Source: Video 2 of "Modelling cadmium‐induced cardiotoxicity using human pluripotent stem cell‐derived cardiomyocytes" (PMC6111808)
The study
The authors differentiate H9 human embryonic stem cells into cardiomyocytes (H9-CMs) in a 2D monolayer protocol, purify them by glucose starvation, expose them to cadmium chloride and test how the cells respond.

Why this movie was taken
If it is Video 2, it is part of the basic description of the cells before any cadmium experiment and shows H9-CMs after the monolayer was digested. The identification rests on file order and is unsure: it could be Video 1 (the undigested monolayer), and the clumped cells in view would also fit Videos 3 to 5 (clusters of H9-CMs after 24 h in 0, 30 or 100 µM CdCl2). Treatment is therefore not certain. One transmitted-light view, apparently phase contrast, with no fluorescent marker described; black bars at the sides are not part of the field. No label, clock or scale bar is visible, and frame interval and magnification are not given. Many frames are repeats.

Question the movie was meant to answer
Do the cells in this culture show any movement, and if so where and with what timing?

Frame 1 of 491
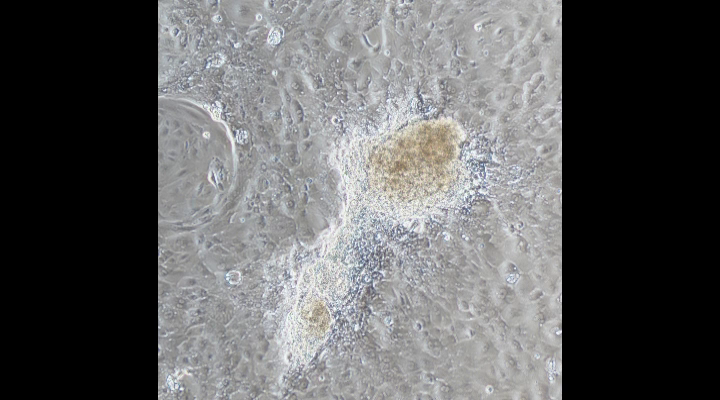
This culture derives from human embryonic stem cells steered toward heart muscle. In such cultures, cardiomyocytes typically fire action potentials without a nerve or an electrode: membrane depolarisation admits calcium through L-type channels, the sarcoplasmic reticulum releases more, and calcium bound to troponin lets myosin pull on actin. Gap junctions pass the excitation between neighbours, so a connected cluster can twitch as one, while cells without sarcomeres may only be tugged passively. The movie asks which parts move and when.

Here the cells have piled into a large mound, thick enough at its core to block much of the light, and a smaller one, joined by a bridge of crowded cells that could carry force or excitation between them. Around them, flat, spread cells with visible nuclei form a nearly continuous sheet; they look more like stromal or epithelial-like cells than compact myocytes, though morphology cannot settle identity. Beside the mounds, a smooth curved rim encloses thinly spread cells, possibly a fluid-filled dome or cyst. Scattered rounded, refractile cells are probably loosely attached or dying, which is common in culture and does not point to cadmium. The culture is intact and attached, but one still frame cannot show whether it beats.

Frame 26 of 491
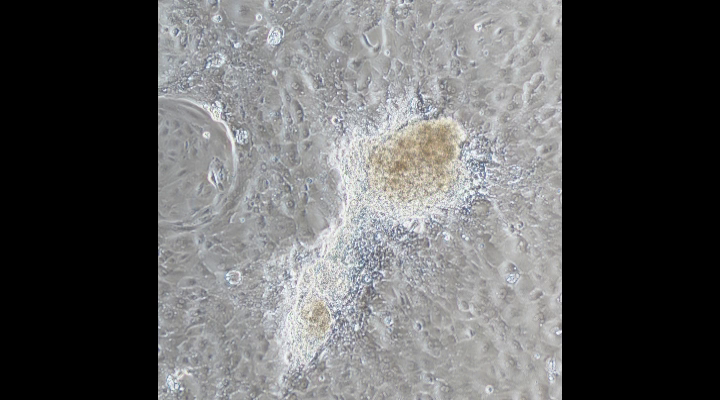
The culture appears to be at rest in this stretch: neither mound visibly shortens, the bridge between them keeps its outline, and the spread cells beside the large mound hold their positions, with nothing beyond slight flicker in texture. A contraction of the core strong enough to shift its margin should tug the flat cells attached there and then let them spring back, and no such paired displacement shows.

If these are working cardiomyocytes, they may be between beats, with cytosolic calcium pumped back into the sarcoplasmic reticulum by SERCA or expelled by sodium-calcium exchange, so few myosin heads are bound to actin. Stem cell-derived myocytes can pause for a second or more between spontaneous action potentials. The quiet could equally mean the mounds contain few contractile cells, or that twitches deep inside are hidden by their thickness. With repeated frames and no known interval, this pause says nothing yet about beating rate or cadmium.

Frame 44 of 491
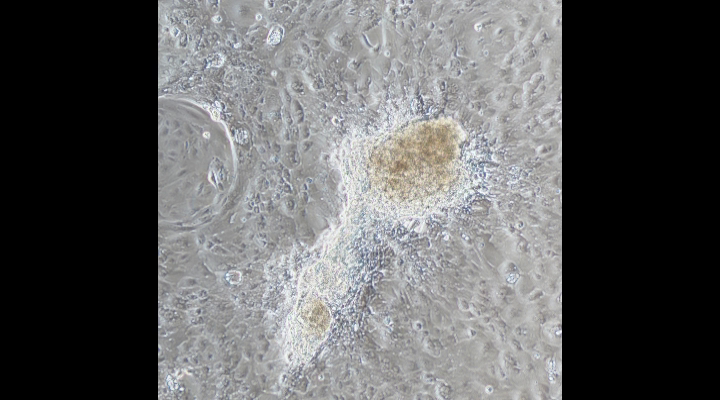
The culture contracts, and this is its first visible beat. Straight after the quiet stretch, cells around the large mound move toward its core from opposite sides: the far fringe and the crowded bridge approach each other, and flat cells beyond the mound are drawn in with them. The smaller mound's outer flank moves early and its tip shifts toward the bridge. The bridge itself barely moves at first, then follows. Each shift is only about 1% of the large core's width, so it looks like a change of texture, yet opposite directions on opposite sides are what shortening tissue produces and a drifting or refocused image cannot.

The likely cause is a spontaneous action potential that raises calcium in coupled myocytes, so crossbridges shorten them while attached neighbours are pulled along. The curved rim is displaced too, whereas the thin cells inside it stay still, so force travels through the sheet but not into that area. Contraction is held for several frames and by the end has just begun to ease.

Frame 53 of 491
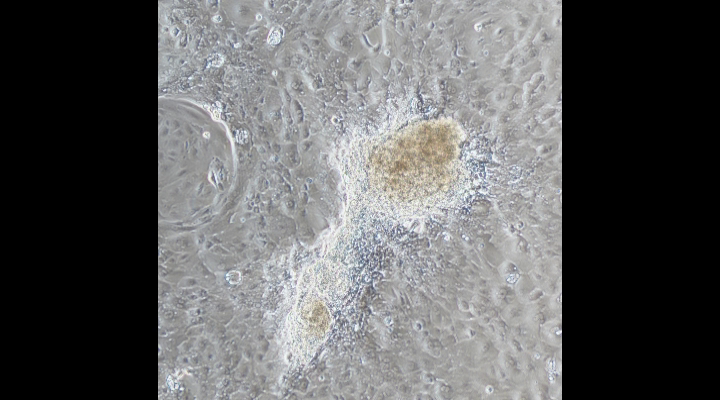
The culture relaxes and completes its first beat. The far fringe of the large mound, the bridge and the flat cells beyond the mound all move back the way they came, and nearly all of the return happens in one step early in the interval. The texture change in the bridge is therefore recoil, with its cells coming back to their resting places. The fringe briefly swings outward past its resting position before settling, as elastic tissue does when a pull is released.

Relaxation follows when SERCA and sodium-calcium exchange lower cytosolic calcium, troponin shuts off the crossbridges, and titin and the stretched surroundings restore length. That chain is known from other work; here only the mechanical outcome is seen.

The return is not simultaneous. The curved rim and the sheet beside it are still largely displaced when the bridge has already recovered, and they have a little left to regain at the end. A slower local relaxation or delayed elastic recoil in that sheet could explain the lag.

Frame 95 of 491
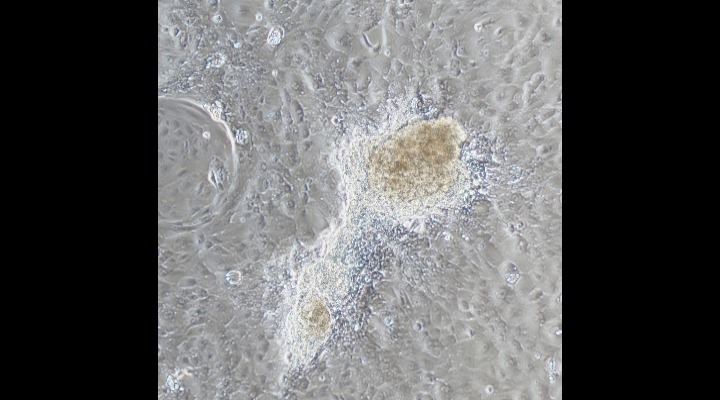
The culture finishes relaxing and then rests, as working heart muscle does in diastole. In the first part of the interval the last displaced region, the curved rim and the sheet beside it, settles back. After that the mounds, bridge and flat cells hold their resting positions to the end, matching where they were before the contraction. The tissue has therefore returned fully, which separates a beat from a lasting rearrangement or a slow creep.

During this pause myocytes would keep cytosolic calcium low while they drift back toward firing threshold. In stem cell-derived cardiomyocytes this automaticity comes from coupled calcium and membrane clocks (PMC13466060), although neither voltage nor calcium is reported here.

The curved rim's steady position in this pause gives no sign that the possible dome is filling or collapsing, though fluid transport would probably be too slow to see. The long rest also shows that the tissue is not held in sustained contracture.

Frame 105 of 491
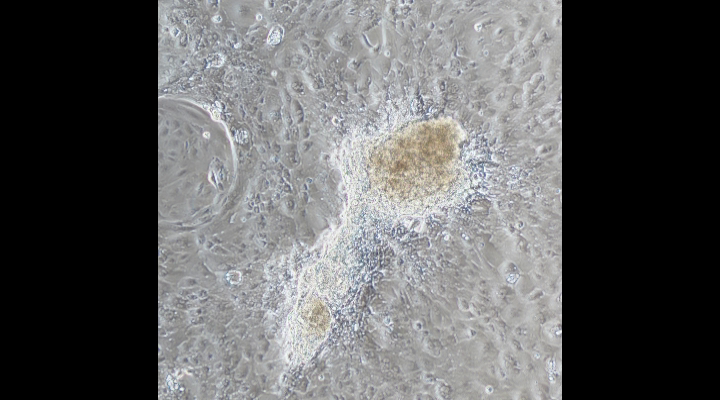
The culture contracts a second time, with the same geometry as the first beat. Fringe cells on opposite sides of the large mound again move toward its core, flat cells beyond it are pulled in, and the tip of the smaller mound shifts toward the bridge. The two ends of the system therefore shorten within one event, as expected if gap junctions carry excitation between them, though a mechanical pull through shared tissue could add to this.

The order within the beat is informative. The smaller mound's outer flank and the flat cells beside it have already made nearly all of their movement when the bridge has made about a fifth of its own, and the bridge catches up by the end. The bridge lies between two pulling mounds, so opposing forces may hold it still at first. It is conspicuous because its crowded, refractile cells change appearance when they shift, which does not make it the site where the beat starts. Late movement also need not mean late excitation.

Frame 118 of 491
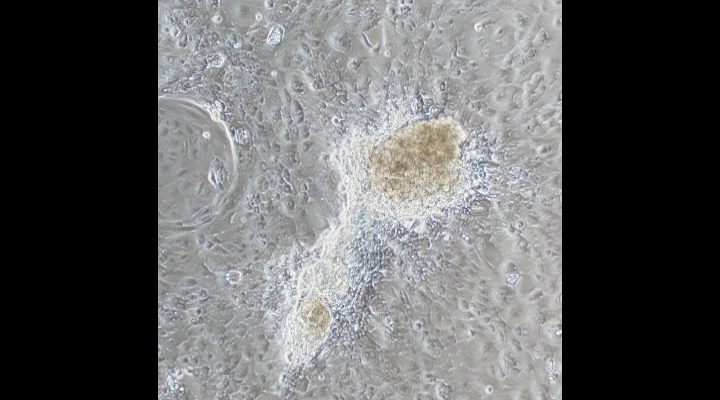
Contraction reaches its peak and is held, and the tissue then begins to let go. Early in the interval the bridge completes its shift toward the large mound and the flat cells beyond the mound are drawn in as far as in the first beat. Toward the end the far fringe and bridge have given back roughly half of their displacement. The large core is not rigid: its side facing the curved rim is displaced toward the centre, while its opposite edge has already moved back out.

The mounds thus do not tighten and loosen as one block. Thick clusters could contain myocytes that activate or relax at different moments, and cells that relax early can be stretched by neighbours still generating force. In other stem cell-derived cardiomyocyte sheets, contraction can start at several sites and relaxation can begin near the centre (PMC7511828), so uneven motion of this kind is not unusual.

The curved rim remains fully displaced as release begins, so it again lags the mound.

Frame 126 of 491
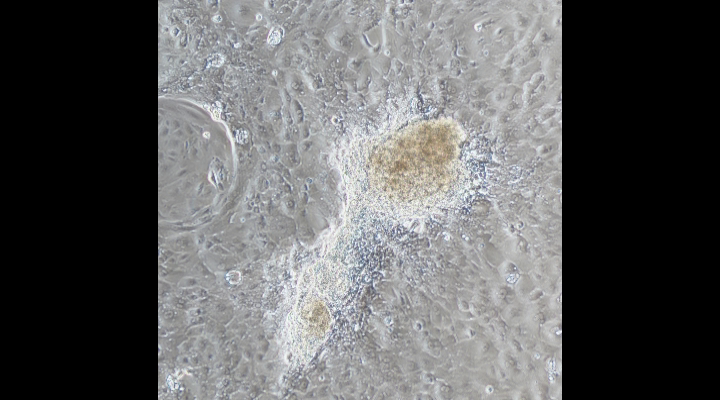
The culture relaxes from its second beat. Bridge cells return to their resting places and regain their resting outlines, the far fringe of the large mound moves back out, and the flat cells beyond it slide back. Most of this happens in the first step, so release is about as rapid as the contraction that preceded it.

The fringe beside those flat cells overshoots, swinging outward by roughly three quarters of its inward movement before it settles. This rebound is evidence of stored elastic force: stretched matrix, cytoskeleton and attached neighbours pull the cells back once crossbridges stop holding. The core's edge on that side moves outward too, so the mound itself takes part.

The curved rim and the sheet beside it are last again, still more than half displaced when the bridge is back at rest. The order repeats that of the first beat. It probably reflects either a patch that relaxes later or a sheet that transmits recoil slowly; the images cannot tell these apart.

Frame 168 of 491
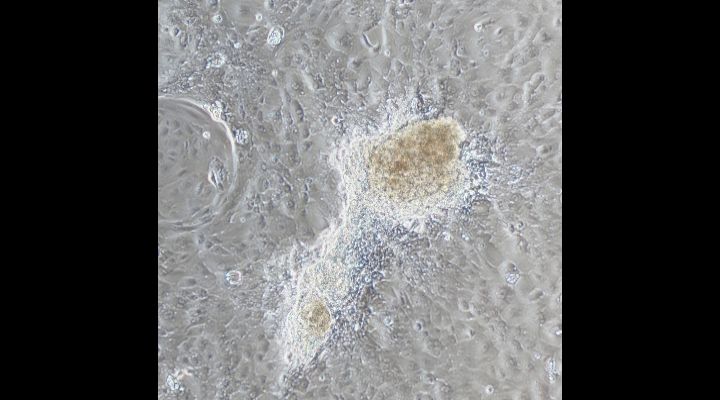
The culture settles, rests through a long diastole, and is just starting its third contraction at the end. The curved rim and the sheet beside it complete their return early, after which every region keeps its resting place for most of the interval. Such a pause between brief movements is how spontaneously firing myocytes behave: calcium stays low until depolarisation reaches threshold.

The new movement appears first around the smaller mound. Its outer flank, its tip and the flat cells beyond that flank have covered about a fifth to a third of their path, whereas the bridge and the curved rim have not moved. The flat cells beyond the large mound have barely begun. This makes the smaller mound's outer side the earliest visible mover and a reasonable candidate for where the beat begins.

That remains a guess about excitation. Softly anchored cells also move sooner than cells held between opposing pulls, so only voltage or calcium imaging could place the pacemaking site.

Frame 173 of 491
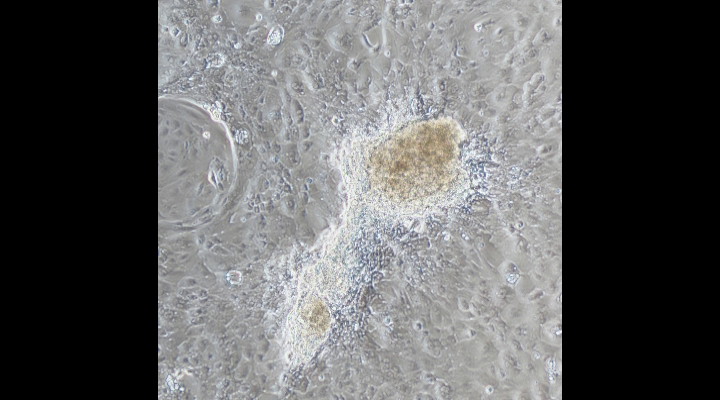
The third contraction sweeps through the culture. In one step the smaller mound's flank and tip reach full displacement, while the far fringe of the large mound and the flat cells beyond it reach over four fifths of theirs. The bridge has moved only about a third of its way and the curved rim about half. Distant flat cells change because they are being tugged through the sheet, by smaller amounts the further they lie from the mounds.

A spontaneous action potential spreading through coupled myocytes would recruit the tissue this quickly. The flat cells themselves may be passive: stromal cells without sarcomeres would move if they are bound to contracting neighbours. Movement alone cannot say which of them shorten, and some cardiac fibroblasts also share connexin 43 gap junctions with stem cell-derived cardiomyocytes (PMC7284308), so electrical and mechanical links may both cross the boundary.

The bridge is again late, as in the previous beat, which argues against treating it as the source.

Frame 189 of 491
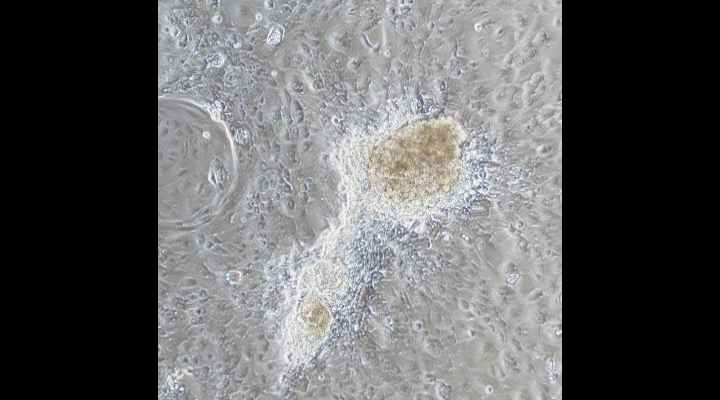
The third contraction peaks, and relaxation is well under way by the end. The bridge reaches its full shift toward the large mound about midway, when the edge of the large core nearest the flat cells has already moved back from its inward position. The two sides of the core therefore contract out of step. Its paler, grainier look in part comes from this small deformation, since cells that shift within a thick mound change how much light passes.

By the end the bridge has given back about three quarters of its displacement and the far fringe about two thirds. The smaller mound's tip and the flat cells beyond the large mound still hold more than half of theirs, and the curved rim is at its maximum. Release is thus staggered across the tissue, with the bridge the last to shorten fully and among the first to recoil.

A bridge held between two mounds would do this if its position tracks the balance of their pulls more than its own crossbridge activity. It may still contain myocytes.

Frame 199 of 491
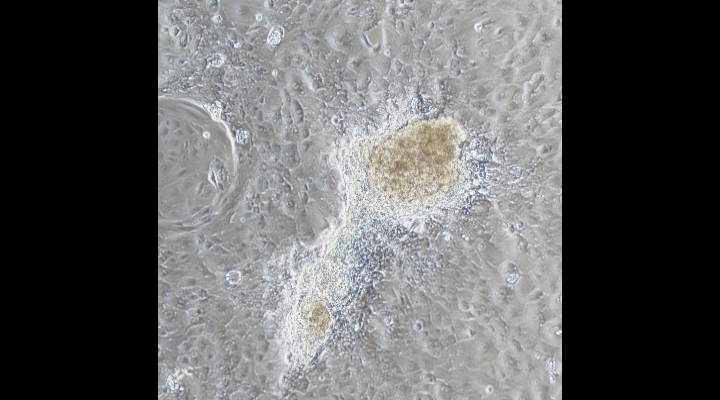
The culture completes the relaxation of its third beat. The far fringe of the large mound, the bridge and the smaller mound's tip come back to their resting places, and the flat cells beyond the large mound are released. The fringe nearest those cells swings outward past rest and then returns, the same elastic rebound that followed the second contraction.

The curved rim and the neighbouring sheet trail again. They still hold nearly half of their displacement when the bridge and mounds have recovered, and lose almost all of it by the end. Because this lag recurs in every beat so far, it is a property of the tissue there. A separate group of myocytes that relaxes later could cause it, or a compliant sheet that recoils slowly.

The bridge's dark outlines return because its cells return. The large core's fine grain looks slightly different from beat to beat, but its edges come back to the same place, so no lasting change of shape follows the beat.

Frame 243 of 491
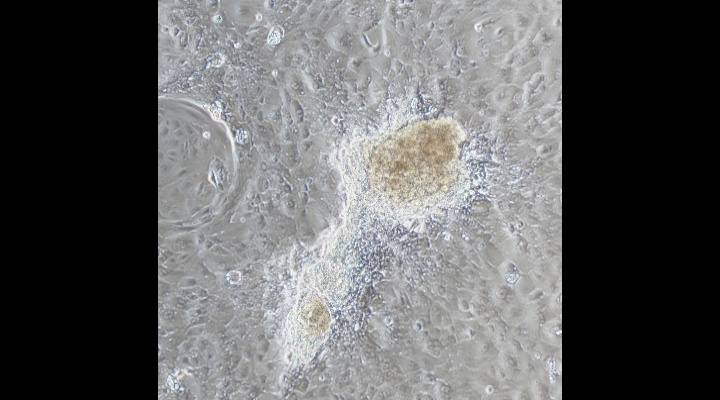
The culture rests in diastole for most of this interval and begins its fourth contraction at the very end. No region moves appreciably until then, so the mechanical pause is complete. With crossbridges detached, the stretched tissue holds its resting length, and a slow drift of membrane potential toward threshold would be invisible here.

The movement then starts in the same place as the last one. The smaller mound's outer flank and tip, and the flat cells beyond them, have made about a third or more of their displacement. Flat cells beyond the large mound have made about a fifth. The bridge has not yet moved, although its outlines already look slightly different because the tissue on either side is shifting.

This repeats the order at frame 168, and a repeatable order supports a stable leading region on the smaller mound's side, or cells there that are simply freer to move. The interval from the previous onset, about 73 frames, matches the earlier ones closely, so the rhythm is regular.

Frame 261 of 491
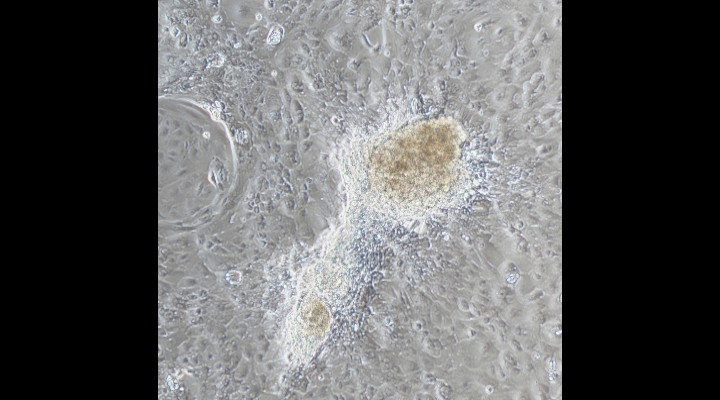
The fourth contraction rises, peaks and starts to release within this interval. The smaller mound's tip reaches full displacement at once and the far fringe of the large mound nearly does, while the bridge needs one further step and is still fully shifted when the fringes have begun to ease. The two sides of the large mound converge by about the same amount as in earlier beats, so force output looks steady from one beat to the next.

A constant amplitude suggests that each action potential triggers a similar calcium transient and that diastole is long enough for the sarcoplasmic reticulum to refill. Calcium itself is not reported.

By the end the bridge and far fringe have returned most of the way, but the smaller mound's tip and the flat cells beyond the large mound are still about half displaced and the curved rim is at its peak. Detail changes far out in the sheet because those cells are being carried along with the contraction, and nuclei there shift too little to notice by eye.

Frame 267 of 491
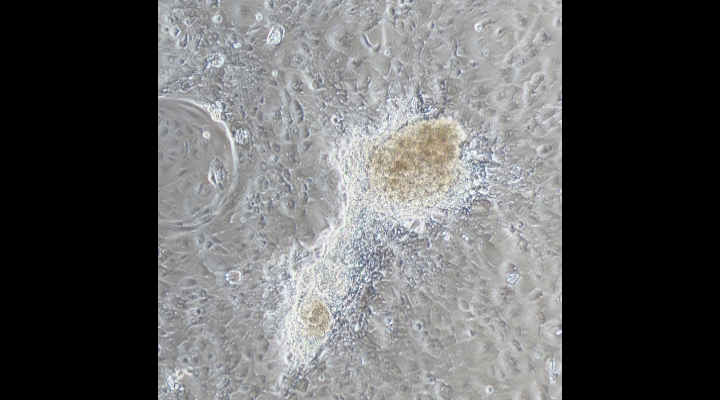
The culture nears the end of relaxation in its fourth beat. Bridge cells are back at rest, so the dark outlines that reappear there mark cells returning to place. The large mound's far fringe has come back too, and the fringe nearest the flat cells has swung outward past its resting position, as in earlier beats.

The curved rim and the sheet beside it still hold roughly two fifths of their displacement. Relaxation therefore crosses the culture in the same order each time: mounds and bridge first, the region around the possible dome last. If that region only followed the mounds elastically, a lag would require slow, viscous recoil. If it contains its own myocytes, they would be activated in the same rhythm but release later.

The displacement is small, about 1% of the core's width at most, which fits myocytes shortening against stiff attachments. It is nonetheless real movement with a return, so the tissue is not contracting under purely fixed-length conditions.

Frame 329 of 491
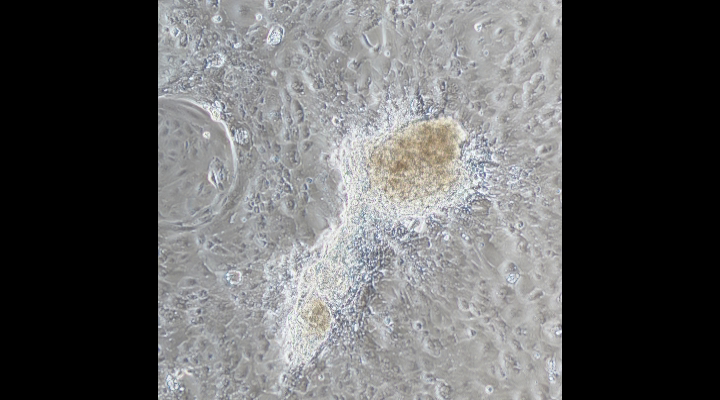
The culture finishes relaxing, rests, and then contracts for the fifth time, reaching its peak at the end. The curved rim settles first, and all regions then keep their places for roughly 35 frames. Movement begins weakly at the smaller mound's outer flank, spreads to the far fringe of the large mound and the flat cells beyond it in the next step, and reaches the bridge's full displacement last.

Both mounds take part. Fringe cells on opposite sides of the large mound close in on its core, and the smaller mound's tip moves toward the bridge. An action potential shared through gap junctions would couple them, with force passing along the tissue as well.

The isolated rounded cell beyond the smaller mound moves early with its surroundings, which shows that it is attached to a sheet under tension. Cells far out in the flat sheet gain a little contrast as the tissue tightens, possibly because the pull tilts or lifts them slightly. The stillness before this beat is a true diastole.

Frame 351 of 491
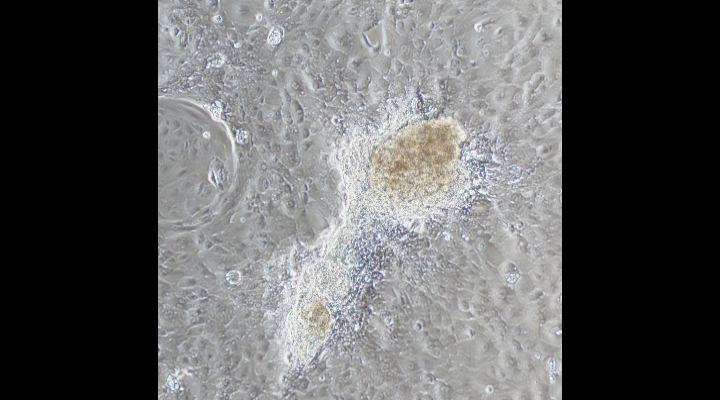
The fifth contraction releases and the culture returns to rest. At first the bridge's texture looks smeared because its cells are partway back, having given up more than half of their shift toward the large mound. They and the far fringe are then fully returned, and the bridge's rounded edge cell shows its resting rim again. The fringe nearest the flat cells rebounds outward before settling.

This is a complete beat: the same cells move inward, hold and come back. Calcium removal and crossbridge detachment would permit the return, and the stretched sheet and cytoskeleton would drive it. The flat cells are released along with the mounds, so they are mechanically part of the beat whether or not they contract.

The curved rim is still at its maximum when the bridge is on its way back, then falls to rest a step or two later. That order has held in every beat. By the end nothing is left displaced except a trace in the sheet beside the rim.

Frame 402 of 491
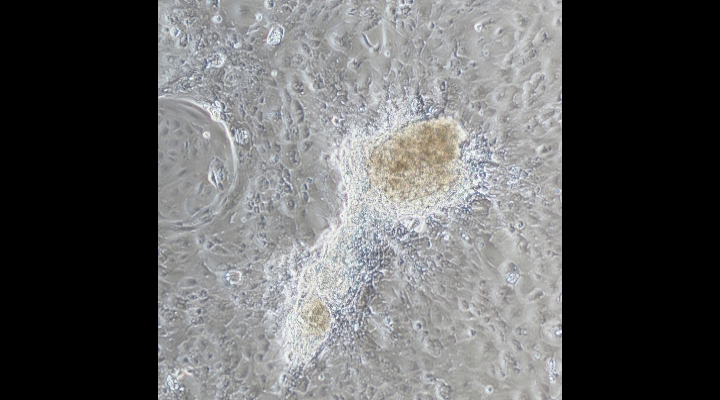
The culture rests through the first two thirds of this interval and then makes its sixth contraction, which is at its peak at the end. The change appears almost everywhere at once because the mounds pull on the whole attached sheet. Flat cells beside the large mound are drawn in by about as much as its fringe, while cells in the far corners move by only a tenth as much. A falling-off with distance is what tissue under tension shows, and an image refresh would not.

The smaller mound's outer flank and the flat cells beyond it lead once more, about a quarter to two fifths of the way along before the bridge stirs. The bridge ends fully shifted toward the large mound, which explains why its rounded edge cell loses its clear rim and its neighbours appear to smear.

The gap beside the bridge keeps nearly the same width because its cells move only slightly, so it is a poor gauge of contraction. The spacing from the fifth onset is again about 73 frames.

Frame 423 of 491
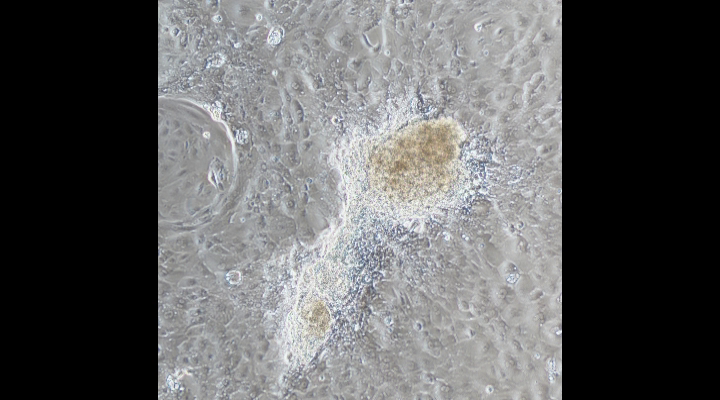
The culture relaxes from its sixth beat and comes fully to rest. The bridge gives back most of its displacement in the first step and all of it in the next, the far fringe of the large mound does the same, and the fringe nearest the flat cells rebounds outward before settling. The distant flat cells lose the slight extra contrast they had during contraction, as expected when tension on them falls.

The smeared look and the reappearing dark rims in the bridge are thus one recoil seen in refractile cells. Its amplitude and sequence match the earlier beats, so the tissue shows neither fatigue nor irregular firing so far.

The curved rim and its sheet again relax after everything else. Their late return, beat after beat, suggests that tissue beside the possible dome follows its own slower course within the shared rhythm. The thin cells inside the rim do not move at all, so the pull stops at the rim or passes beneath or around them.

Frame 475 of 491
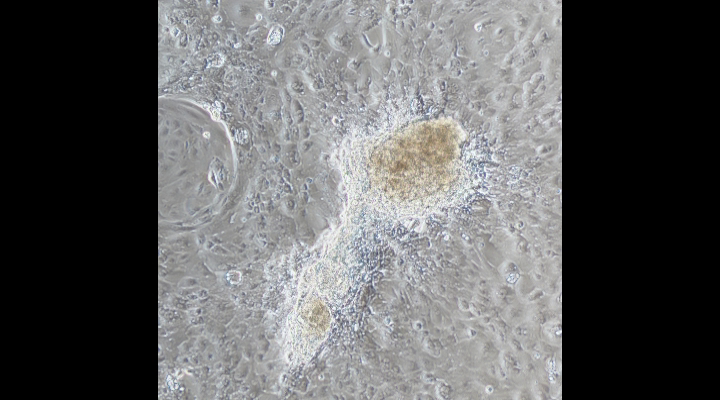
The culture rests and then makes its seventh contraction, still near full strength at the end. No region moves for about 30 frames, then the smaller mound's flank and tip lead, the flat cells beyond the large mound and its far fringe follow, and the bridge arrives last. As the fringes start to ease, the bridge is still at nine tenths of its displacement.

The rhythm is regular. Seven contractions have now come about 72 frames apart, within the few frames by which new images arrive, with the same pattern of convergence each time. Spontaneously firing, coupled myocytes explain this well: a dominant pacemaking group sets the pace and the rest are entrained. A periodic video effect does not, because opposite sides of the mound move toward each other and the cells inside the rim stay put.

Contraction occupies roughly a third of each cycle and rest the remainder. A rate in beats per minute cannot be given without the frame interval.

